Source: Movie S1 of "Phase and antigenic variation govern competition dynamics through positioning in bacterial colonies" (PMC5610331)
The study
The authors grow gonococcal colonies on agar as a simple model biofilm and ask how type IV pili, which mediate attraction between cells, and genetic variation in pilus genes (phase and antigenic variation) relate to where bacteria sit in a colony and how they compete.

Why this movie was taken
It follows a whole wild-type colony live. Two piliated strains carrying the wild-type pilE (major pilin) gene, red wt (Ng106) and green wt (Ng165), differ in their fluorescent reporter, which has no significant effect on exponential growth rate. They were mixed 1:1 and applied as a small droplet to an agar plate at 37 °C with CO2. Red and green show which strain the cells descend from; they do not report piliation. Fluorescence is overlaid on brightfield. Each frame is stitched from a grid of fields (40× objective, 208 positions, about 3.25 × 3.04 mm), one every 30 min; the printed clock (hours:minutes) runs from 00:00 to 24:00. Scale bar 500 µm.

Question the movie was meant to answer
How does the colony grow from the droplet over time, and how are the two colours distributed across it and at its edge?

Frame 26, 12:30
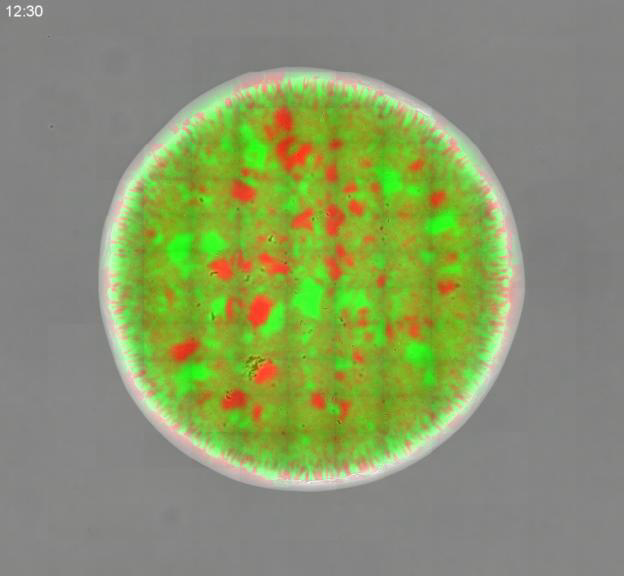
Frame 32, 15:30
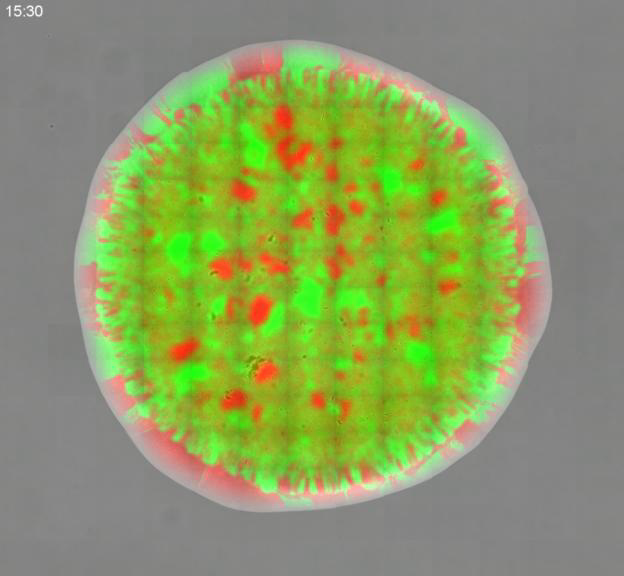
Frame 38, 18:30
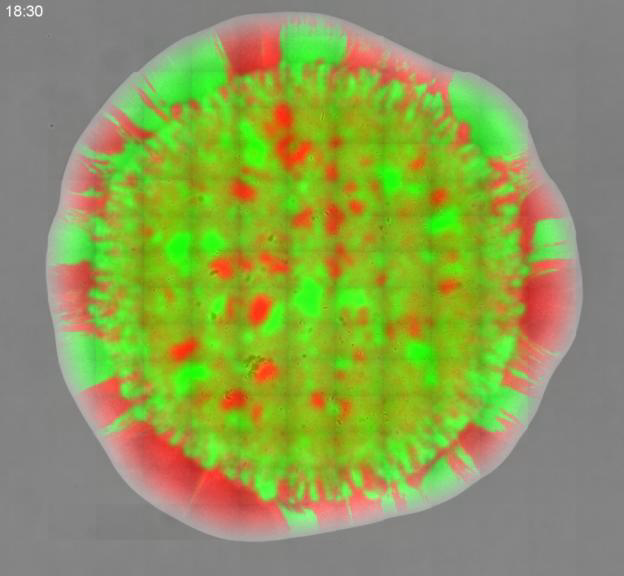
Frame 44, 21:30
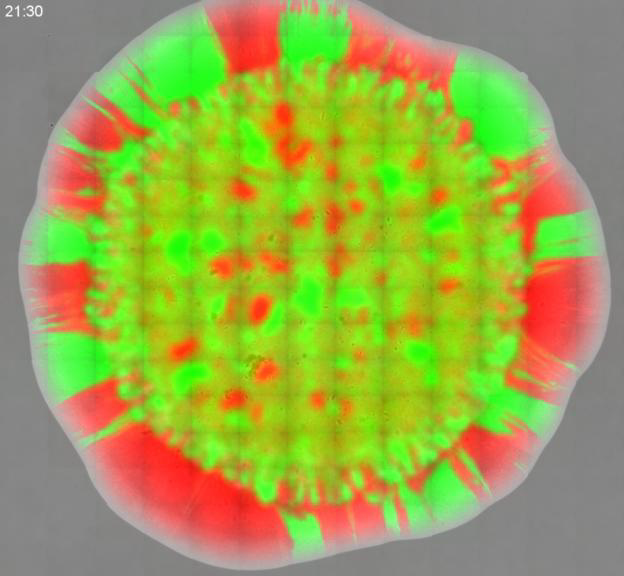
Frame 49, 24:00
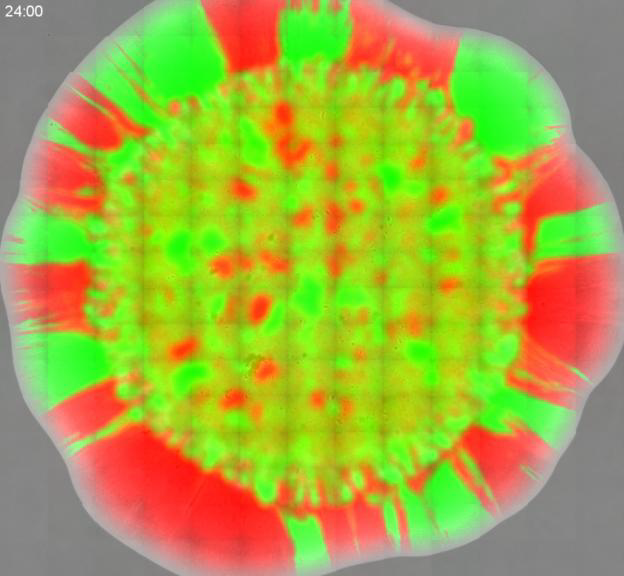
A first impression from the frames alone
The dense body's edge turns into rounded knobs that stop moving once the rim envelops them. Frames: the straight radial streaks of 12:30 become rounded lobes from about 14:00-15:00. One nearly separate Ng165-labelled knob at lower left keeps its place and round shape from about 14:00 to 24:00 while the rim outside it widens by hundreds of micrometres. So the stall there seems to start when the rim passes, not gradually. Established knowledge: pilus-mediated attraction gives gonococcal aggregates liquid-like rounding. Inference: strongly cohesive cells may round up inside a less cohesive surrounding layer, like phase separation, and be arrested by cohesion. Nutrient shadowing by the rim or local vertical growth are alternatives.

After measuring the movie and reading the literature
Gonococcal colony core slows gradually inside its rim
In one gonococcal colony the dense core slowed its outward spread gradually over several hours inside a faster thin rim, as the authors already report; only a minority of the coloured patches at its edge became rounder, and none of this was a sudden stop when the rim passed.

The finding's main claim, a sudden stop when the rim passes, came out against the data, and its cause cannot be tested from these files. Everything below comes from one colony; Movie S2 is a close-up of the same one.

A mixed red/green gonococcal droplet grows into a dense body whose border carries narrow clonal sectors, then a thin rim with a few broad sectors. Where the rim ahead has the other colour, sector ends appear as lobes. They occur in both colours.

The slowing is real but gradual. Material near the body edge moved about 20-22 um/h until 12 h, 12 at 15 h, 7 at 17 h and about 1 at 21 h. In 118 of 120 angles the fall from 80% to 20% speed took at least 3 h. In S2, rim cells lie ahead of the body edge by 7.0-7.5 h, yet 21 of 21 measured lines still advanced at 15 um/h or more over 10-12 h. Being covered by the rim, or being cohesive, is therefore not enough to stop the body. Angles with a wider rim slow more when tracked at the outermost radius, but the sign reverses slightly further in, so a graded local effect is unproven.

Rounding is a minority feature. The lower-left knob picked by the first reader did round. Of 70 border patches facing a rim of the other colour, 21 rounded by at least 20%, 8 lengthened as much, and the median ratio changed only from 1.66 to 1.59 (p=0.023, uncorrected). Among all 168 the change was not significant, nor was it from an 18:00 start. The border pattern as a whole lengthened radially. Patches mostly did not stay put: 6 of 70 moved 26 um or less after 14:00. Saturation and blur in late frames could favour round shapes.

Best reading: clonal sectors of the primary outgrowth become visible against the rim while the body gradually loses outward growth, at the time the rim speeds up from ~30 to 44-55 um/h. Whether the rim takes nutrients, the colony thickens, or age matters was not measured. Piliation of the knobs was not measured either; that the outgrowth is nearly all non-piliated is the paper's sampling.

The source paper already reports slowing at ~15 h, citing Fig. S5, and enclosure of piliated cells, and shows round piliated patches in an engineered mix. Earlier work showed non-piliated gonococci encircling piliated colonies. What is left is a speed curve and a patch count.

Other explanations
1. Rim passage switches the body off. Against: checks (21 of 21 lines advance behind the rim; 2 of 120 angles abrupt). 0.05 as a switch. As a graded local effect 0.25. For: at a 206 px start, wider rim goes with less later movement (rho -0.33 to -0.41, circular p 0.008-0.05; -0.47, p 0.034 over 14-17 h). Against: with the smaller window at 206 px it is -0.24, p 0.067, and at 190-200 px the sign reverses (+0.17 to +0.47, p 0.05-0.19); patches may include rim.
2. Cohesion alone arrests the body. Against: the same body advances steadily at ~25 um/h to 12 h. Piliation of the knobs not measured. 0.1.
3. Drop-like rounding of cohesive patches in a less cohesive rim. For: 21 of 70 patches with an opposite-colour rim rounded >=20% against 8 that lengthened; gonococcal microcolonies in liquid round and fuse. Against: median change is only 1.66 to 1.59, no significant change from an 18:00 start, border pattern lengthens, and bulk cells on agar are reported immobile. 0.2.
4. Contrast, blur, saturation and thickening make patches look rounder. For; the excess of rounding is in the opposite-colour subset, which is selected by contrast. Contributing 0.5; sole cause 0.3.

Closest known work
Nearest: PMC5610331 (source, opened): same colony, slowing at ~15 h and enclosure by non-piliated cells; and round piliated patches in a P+/P- mix (Fig 3). Left as new: only a speed curve and the count of patches that round. PMC4625442 (opened, passages): P- cells expelled to the front encircle a piliated colony on agar; drop-like aggregates in liquid; no border knobs or stall in passages read. PMC8263058 (opened, passages): non-piliated N. cinerea dominate the edge; no knobs in passages read. PMC11813099 (opened, passages): weakly attracting cells form a shell round strongly attracting ones in liquid, not agar. PMC12106844, PMC6959979 (abstract openings only): E. coli colony mechanics and nutrients; front instability in two-species colonies; general background.

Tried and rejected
Blue-channel body-edge finder in S1 failed, replaced by colour-texture tracking. Red/green zero-crossing edge jumped between features, not used. First front segmentation gave false 1716 um values; angular tests using it (mostly null) are discarded and were redone. First automatic knob census rejected nearly all patches because neighbours merged (2 of 118 and 3 of 194 usable); replaced by watershed census with a control. Drift and single-label artefact rejected.

